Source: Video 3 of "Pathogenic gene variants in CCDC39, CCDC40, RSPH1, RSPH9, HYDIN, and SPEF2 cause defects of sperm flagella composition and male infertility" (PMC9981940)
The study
The authors examine men with variants in genes for parts of the axoneme, the microtubule core shared by motile cilia and sperm flagella. They compare sperm and airway cilia using semen analysis, high-speed video, immunofluorescence and electron microscopy.

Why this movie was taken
It is the high-speed video of sperm from individual OP-122, who carries two frameshift variants in CCDC39 (c.1072del and c.1007_1010del). CCDC39 encodes an axonemal ruler protein. About 10 µl of liquefied ejaculate was filmed at 37 °C with a ×20 or ×40 objective (which one is not stated). It is a single greyscale transmitted-light view with no fluorescent marker described. There is no printed clock or scale bar; the frame interval is not given.

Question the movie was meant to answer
What do the sperm and their flagella look like in this man's semen, and how, if at all, do they move?

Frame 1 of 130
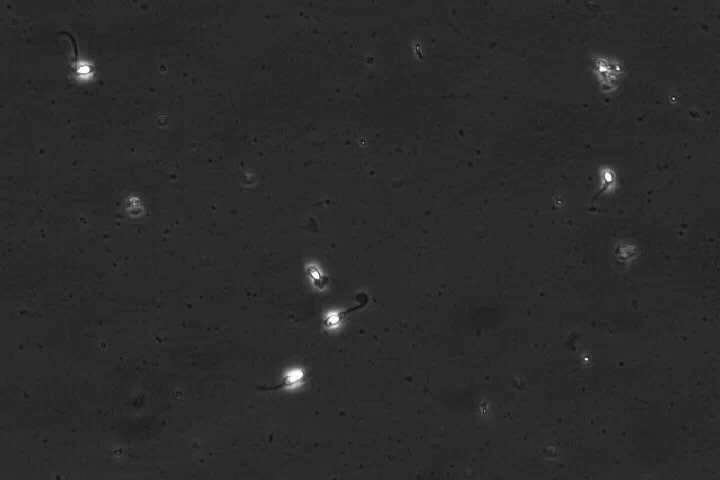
These are human sperm in liquefied semen, and each should be driven by a flagellum roughly ten times as long as its head. Inside a normal flagellum, dynein motors slide the nine outer microtubule doublets against each other, and linkages between doublets turn that sliding into travelling bends. In other work, CCDC39 pairs with CCDC40 as a ruler along each doublet, setting the 96-nm repeat at which inner dynein arms and the nexin-dynein regulatory complex dock. Without it, axonemes become disorganised. The movie asks whether sperm carrying two CCDC39 frameshifts build a usable tail and can beat it.

Assembly already looks defective. The five recognisable sperm have compact, highly refractile heads, but their visible tails extend only about two to four head lengths. One flagellum ends in a tight curl or knob, one sperm has only a dark clump behind its head, and the others carry short, bent or gently curved tails. This fits failed elongation or stability of the axoneme, though out-of-focus tail tips could hide some length, and coiling can also follow osmotic stress or ageing. The sperm are sparse among granular bodies, perhaps shed round cells or cell remnants. A single frame cannot show whether any flagellum beats.

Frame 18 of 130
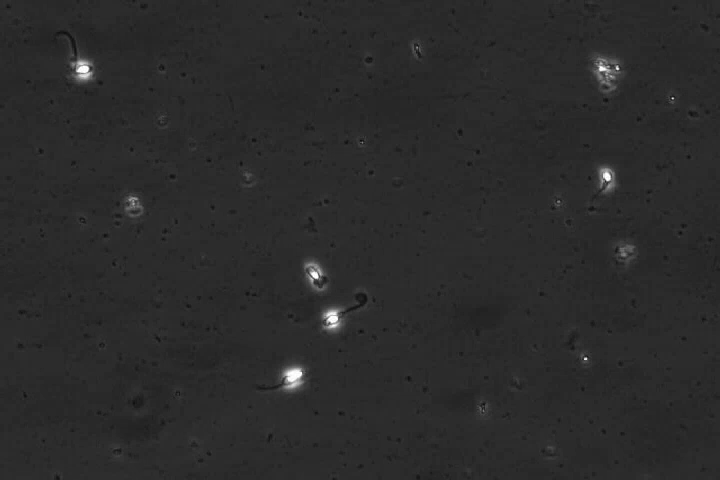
No flagellum produces a visible bend over this interval. The hooked tail, the curled or knobbed tail and the two gently bent tails keep their shapes, and the sperm with only a clump behind its head does not twitch. The heads neither yaw nor advance. Their tiny displacement is shared by the neighbouring round bodies and debris, so the fluid or stage is carrying them.

The persistent curvature suggests that these are fixed deformities rather than beats caught mid-stroke. Probably, dyneins in a disorganised axoneme cannot turn doublet sliding into a travelling wave: without the CCDC39 ruler, inner arms and nexin links would lack ordered docking sites. Stillness alone cannot separate this from dead or ATP-depleted sperm, which would need a viability test. Because the frame interval is unknown, these 17 frames may also cover only a fraction of a second, too short to exclude slow or intermittent twitching.

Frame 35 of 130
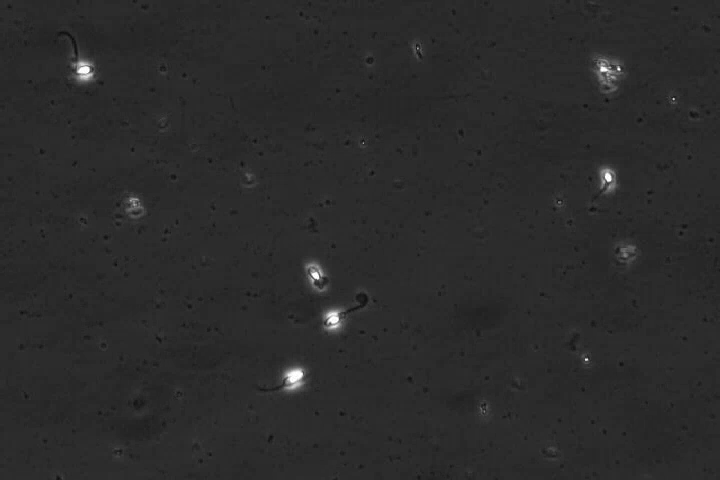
The sperm remain immotile, and no flagellum starts a bend or changes its curvature beyond frame-to-frame flicker. The hooked tail keeps its arc, the knobbed tail stays curled at its end, and the clump behind the tailless-looking head does not unfold. Heads and round bodies shift together, by a tiny amount, which is passive drift rather than swimming. Late in the interval the sperm with the gently curved tail, next to the knobbed one, turns by about 2° as a unit, head and tail together. This is close to the limit of what can be seen, and with no bend travelling along the tail it is not a stroke.

Firm sticking to the glass would not explain the lack of beating well: a human sperm held by its head goes on beating its tail (PMC5680276), and none does so here. The failure therefore more likely lies in the flagellum itself, either because its axoneme cannot coordinate doublet sliding or because the cell has no ATP to power dynein. The abnormal tail shapes favour a structural fault, which would fit loss of the CCDC39 ruler, but the movie cannot show the doublets or whether these sperm are alive.

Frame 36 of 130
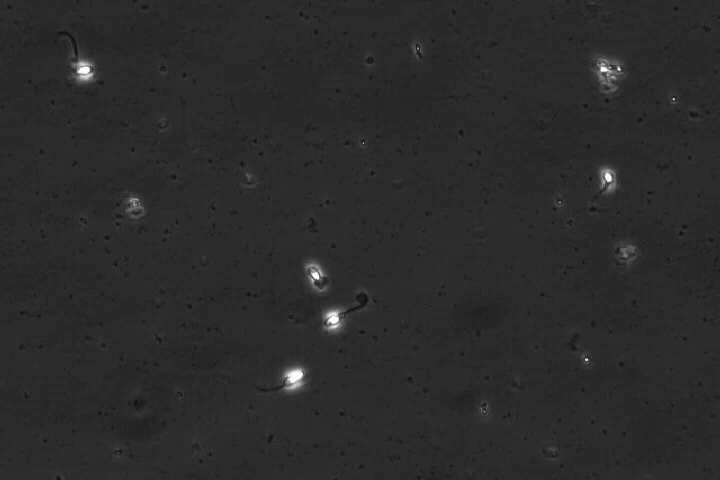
The sperm stay immotile across this single frame step: the knobbed flagellum keeps the same straight shaft and curled end, the clump behind its neighbour's head holds its outline, and no head turns. One step adds little evidence by itself, because the frame interval is unknown and even a beating tail might move only slightly between neighbouring frames. It does extend the unbroken absence of beating since the first frame.

The knobbed sperm shows where its defect lies. Its flagellum leaves the head as a fairly straight shaft and is rolled up or swollen only toward the end, so the tail was at least partly built and attached. The knob is probably coiled axoneme or retained cytoplasm, and the neighbour's clump could be a more severe version of the same fault. Transmitted light cannot distinguish these, or link either directly to loss of CCDC39. Coiled tails do, however, dominate in another man with two CCDC39 variants, at about 82% of his sperm (PMC9251071).

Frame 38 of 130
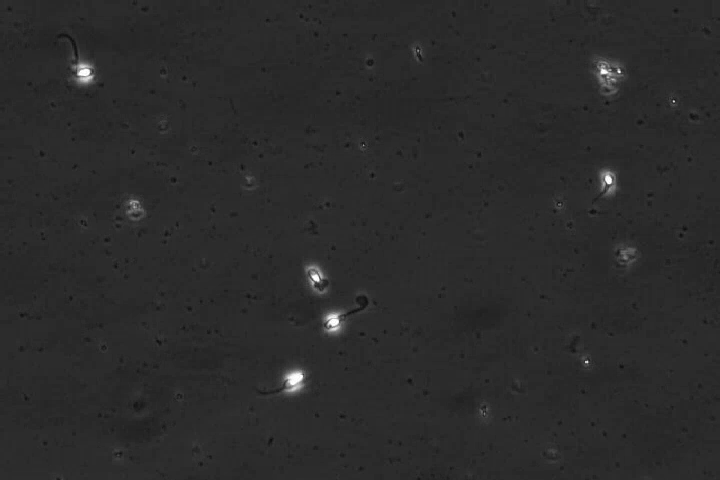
The sperm still generate no movement of their own. All five shift slightly in the same direction, by about the same amount as the round bodies and the smallest specks. None yaws or moves relative to its neighbours, and the hooked, knobbed and gently curved tails keep their shapes to within flicker. Because this shift is shared by objects of such different sizes, it looks more like a jolt of the stage or chamber than the fluid drift suggested earlier, though uniform flow is not excluded.

The passive shift is a useful control: displacement this small is detectable here, so a tail bend or head rocking of similar size should also show. Dynein in these flagella is therefore probably producing no effective bending, but three frames of unknown duration cannot exclude slow twitching. They also add nothing to separate a disorganised axoneme from dead or ATP-starved cells.

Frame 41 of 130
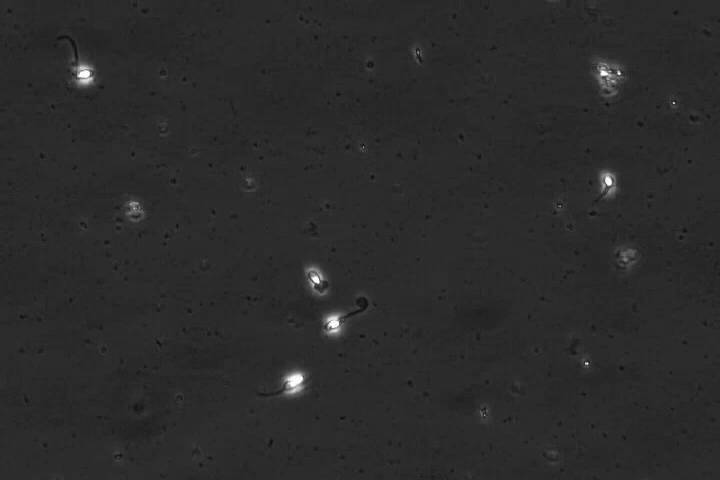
The flagella still do no visible work. Every sperm shifts slightly in the same direction and by about the same amount as the round bodies and specks, while the hooked, knobbed and gently curved tails keep their shapes and their angles to the heads. A beating tail would rock its own head out of step with its neighbours, and none does, so this is again passive displacement, most simply of the stage or chamber.

The smallest specks also keep their spacing, with no obvious Brownian jitter. Either they have settled on the glass along with the sperm, or these three steps last too little time for diffusion to show. The second possibility limits what the stillness means: it argues against rapid beating only if enough time has passed for a stroke. The interval therefore fits flagella that cannot form bends, but adds nothing on whether the cause is a disorganised axoneme, lack of ATP or cell death.

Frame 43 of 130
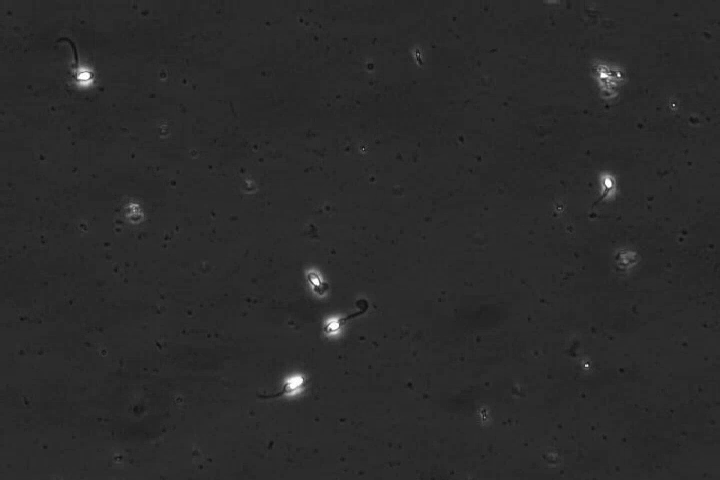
The sperm remain immotile. All five move together with the round bodies and specks by the same small amount, in two nearly equal steps, while every tail keeps its shape and its angle to the head. This is again passive displacement, and no flagellum adds a stroke of its own.

The gently curved tail near the knobbed sperm holds its bend through the shift. I earlier took such persistent curvature as a sign of fixed deformity, but that was too strong: in sea urchin sperm, abrupt ATP loss locks dynein onto the doublets and freezes bends in rigor. The gentle curves alone therefore cannot separate a malformed axoneme from one without fuel. The short tails, the knob and the clump are better evidence of faulty assembly, which would fit loss of the CCDC39 ruler, though this movie cannot test that link.

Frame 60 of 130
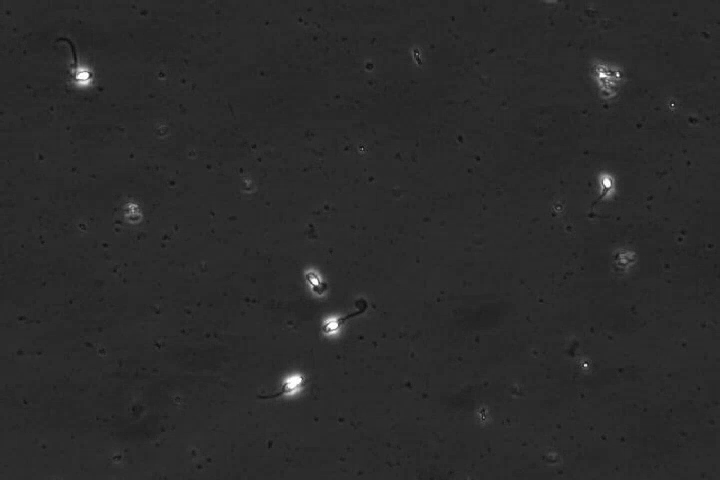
The sperm remain immotile in the sense that matters: no flagellum begins even a small beat. All five cells shift sideways by the same tiny step as the round bodies and specks, and the hooked tail, the terminal knob and the clump behind its head keep their shapes and angles. The gently curved sperm beside the knobbed one is the exception to complete stillness, since it turns by about 2° more, its tail swinging smoothly one way and keeping its curve. A dynein-driven beat would reverse and send a bend along the tail, so this is probably a loosely held cell being turned passively.

The absence of even a small stroke matters because, in other work, airway cilia lacking CCDC39 still move, with a stiff, low-amplitude beat, and keep their outer dynein arms (PMC11274998). My earlier suggestion that missing inner arms and nexin links would by themselves stop the tail was therefore too simple. Probably the long sperm flagellum, which relies heavily on ordered doublets, is more badly disrupted than a cilium, as the short and knobbed tails suggest. Dead or ATP-depleted cells remain possible, and a stiff quiver smaller than the optical blur would go unseen here.

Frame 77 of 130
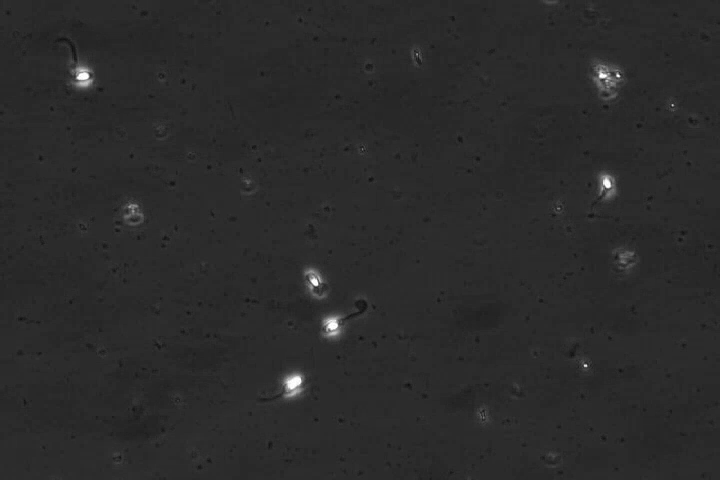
One sperm is clearly changing its orientation, although none beats. The gently curved sperm beside the knobbed one turns about 4° as a unit, its head rotating the same way as its tail overall. The tail sweeps sideways without reversing, and no bend travels along it. The other four hold their angles, so the stage cannot be turning it. Probably this cell is held loosely near its head and weak flow pushes its stiff tail round; very slow active bending is less likely, because the tail keeps its curve.

The hooked tail, this curved tail and the clump look paler, but the flagella are not retracting. Specks and round bodies across the field soften too, which points to a slight change of focus or image compression. Since a thin tail fades this easily, the visible lengths are minimum estimates. The knobbed flagellum is firmer evidence of a defect, because its rolled end stays in view close to the head. It probably reflects faulty axoneme assembly, which would fit CCDC39 loss, although coiling after osmotic stress or ageing could look similar.

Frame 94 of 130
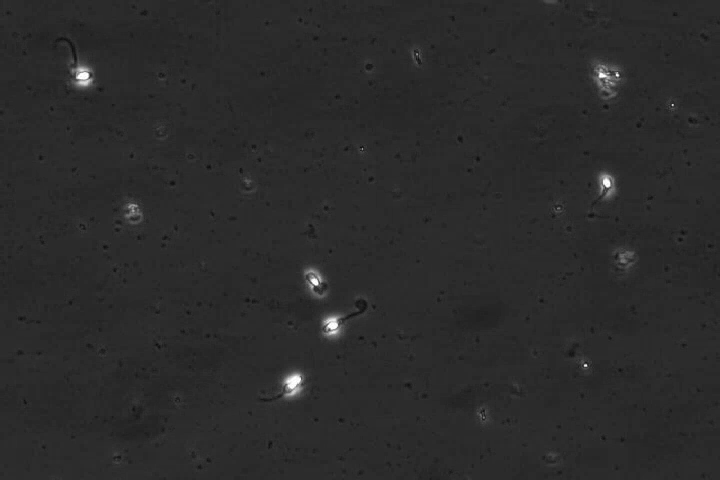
The gently curved sperm goes on turning slowly, by about 2° more at the tail, with its head now clearly following in the same direction. It still makes no stroke: the motion is one-way and the tail keeps its general curve. The other four heads and tails hold their angles, and the remaining shift shared with the round bodies and specks is tiny and passive. Because head and tail turn together, the cell is probably pivoting on a loose attachment rather than bending its flagellum.

The paler tails and the clump regain contrast as the whole field sharpens, which supports a focus or compression change rather than anything the flagella did. The turn survives this refocusing, so it was not an optical effect. With the clearer view, the hooked and gently curved tails show no extra length, which restores weight to the short-tail evidence, although a tip lying well out of the focal plane could still be missed.

The clump is now a compact, dark, lobed mass pressed against the base of its head. It is probably a tightly folded or coiled flagellum, or retained cytoplasm around a stunted one. In another man with two CCDC39 variants, retained cytoplasm did enclose coiled axonemes (PMC7483550). Viability and doublet order remain untested here.

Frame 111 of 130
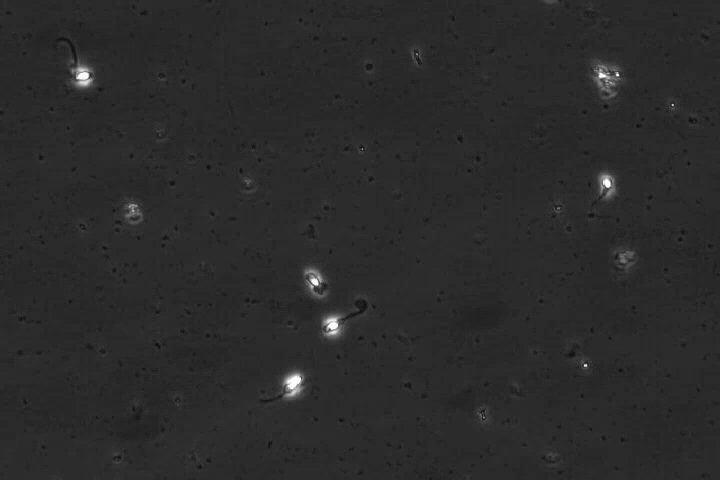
No flagellum beats, even briefly. The gently curved sperm beside the knobbed one swings its tail by another 1–2° in the same direction, without a reversal or a travelling bend. A faint round body far from it also creeps the same way past the settled specks, so a weak current in the semen could be pushing loosely held objects. That makes passive turning the better explanation, though it does not prove it.

What stands out is that tails of very different build fail alike. The hooked flagellum is a smooth, fairly even arc, yet it beats no more than the knobbed tail or the clump. The sperm beyond the group of three, near the cluster of granular bodies, has a shaft leading to a dark dot, from which a faint thread runs back at a sharp angle, probably a kinked tail unless the dot is debris. Shortness or coiling alone therefore does not explain the immotility; even the better-formed tail probably lacks either the internal order or the ATP needed to bend.

This mix of short, bent and coiled tails resembles the flagellar abnormalities reported in another man with CCDC39 variants, whose sperm showed no progressive motility (PMC9251071). Five cells are a small sample, however, and viability is still unknown.

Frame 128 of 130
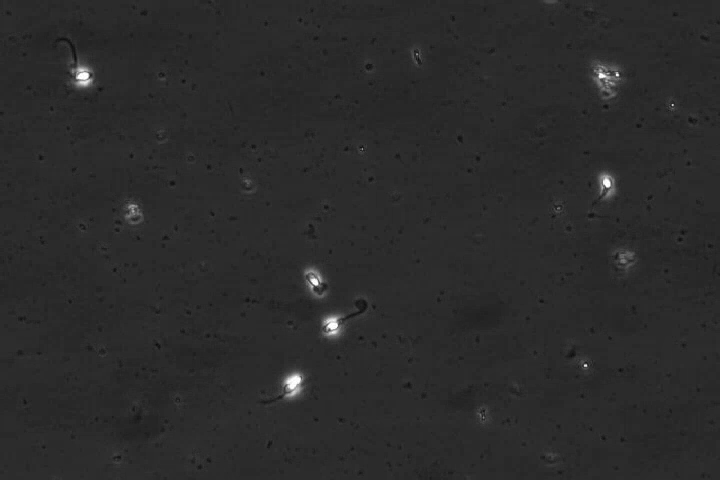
The sperm end this stretch without a single flagellar beat. The hooked and knobbed tails and the clump keep the same form throughout. The gently curved sperm swings its tail a little further, bringing its slow turn since the start to about 15° at the tail and about 11° at the head, always the same way. A beating sperm would instead wag to and fro, so this cell is probably being turned by weak flow, or relaxing on a loose attachment.

Ordinary beating is unlikely. Human sperm tethered by the head beat at about 20 times a second (PMC5680276). In another movie of this study, of swimming sperm, tails are about two and a half times as long as these on heads of similar apparent size, and they change shape within a frame or two. If this clip was filmed at a similar interval, nearly 130 frames would span many strokes. The intervals are not stated, so this comparison is only a guide, and rare or very slow twitches could still be missed.

The best reading is absence of flagellar beating in all five sperm, with visibly malformed flagella in at least some. Probably, without the CCDC39 ruler, doublets lose the inner arms and links that keep the axoneme ordered, so tails assemble poorly and dynein force cannot become a wave. Testing this needs electron microscopy or immunofluorescence, plus a viability stain to exclude dead cells.

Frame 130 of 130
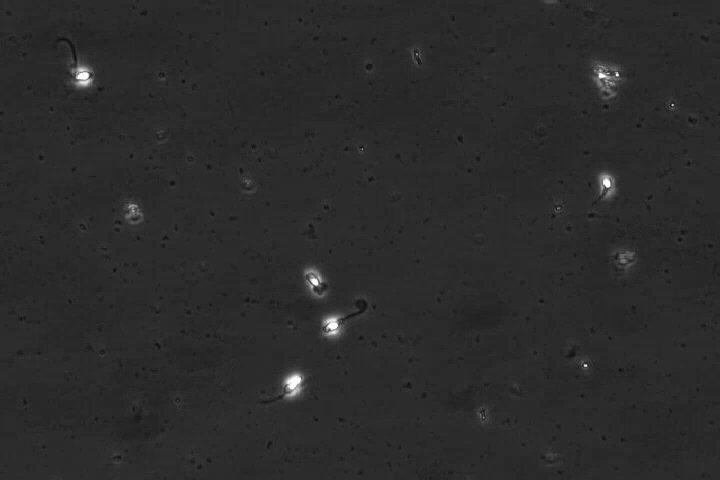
The sperm end the movie without beating: over these last two steps no flagellum bends, no head rocks, and the hooked, knobbed and gently curved tails and the clump all stay as they were, with only contrast flicker left.

Functionally, these five cells show no means of propelling themselves; the slow turn of one of them carried it nowhere. Sperm with tails like these could not be expected to swim through cervical mucus or push through the egg's coat, which would fit infertility in this man. The heads look compact, but the movie says nothing about their DNA or whether the cells are alive.

The case against ordinary beating holds only if the clip really spans several strokes. The lack of strokes and the tail shapes fit an axoneme built without its CCDC39 ruler, but they do not prove it. Outcomes also vary: one man with two CCDC39 variants had mostly abnormal tails, yet 46% of his sperm moved (PMC7483550).

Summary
A human sperm swims when dyneins slide its axonemal doublets and linkages turn that sliding into travelling bends. In other work, CCDC39 and CCDC40 form the ruler that positions inner dynein arms and nexin links (PMC11274998). Here, from frame 1 to frame 130 (real time unknown), none of the five recognisable sperm beats its flagellum or swims. The hooked tail, the knobbed tail, the kinked tail and the clump behind one head keep their forms and angles. One sperm is not quite still: the one with the gently curved tail, next to the knobbed one, turns slowly and always the same way from about frame 26 onward, by about 15° at the tail and 11° at the head, fastest between frames 60 and 77. It sends no bend along its tail and never reverses, so it is probably being pushed round a loose attachment by weak flow. Otherwise the sperm are displaced only with the round bodies and specks, by about a third of a head length between frames 36 and 43 and much less at other times, so the stage or chamber probably moved them. Visible tails reach only about two to four head lengths, against roughly ten normally. Probably the axonemes assembled poorly and cannot convert dynein force into a wave, but dead or ATP-depleted cells would also fail to beat.

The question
The movie answers this partly. It clearly shows five sperm with short, hooked, knobbed, kinked or seemingly missing tails (frames 1, 36 and 94) and no flagellar beat through frame 130. The slow turn of one sperm and the shared shift between frames 36 and 43 show that small movements are detectable, yet no tail wags to and fro. In the study's movie of swimming sperm, tails are much longer and change shape within a frame or two, which makes the absence here striking, though the two frame intervals may differ. Slow or rare twitching stays open, and faint or out-of-focus tips make tail lengths minimum estimates. Five cells cannot represent the whole ejaculate. The movie shows neither viability nor axoneme structure, so it fits CCDC39 loss without proving it as the cause. Another man with two CCDC39 variants had mostly coiled tails and no progressive motility (PMC9251071), whereas one with malformed tails kept 46% moving sperm (PMC7483550).

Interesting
1. One sperm pivots slowly while its four neighbours hold their angles. A faint round body elsewhere drifts the same way past the settled specks, so weak flow is the likely cause; I am moderately confident. A very slow active bend or rotational diffusion remains possible. Filming killed sperm in the same chamber would show whether the turn needs a living cell.

2. Sperm sharing one man's genotype have different tails: a smooth hook, a shaft ending in a knob, a sharp kink, a clump at the head base. Assembly may fail at variable stages, or finished tails may later collapse or coil. The variety is clear, its cause uncertain. Tubulin staining and electron microscopy of testicular and ejaculated sperm could separate these.

3. The smooth hooked flagellum beats no more than the malformed ones, so gross shape alone probably does not explain immotility. I am moderately confident. Viability staining, then adding ATP to demembranated sperm, would show whether dynein lacks fuel or the axoneme lacks order.

4. Granular round bodies lie among the few sperm. They could be immature germ cells, leukocytes or residual cytoplasm, hinting at disturbed spermiogenesis or inflammation; confidence is low. Peroxidase or CD45 staining, with germ-cell markers, would identify them.

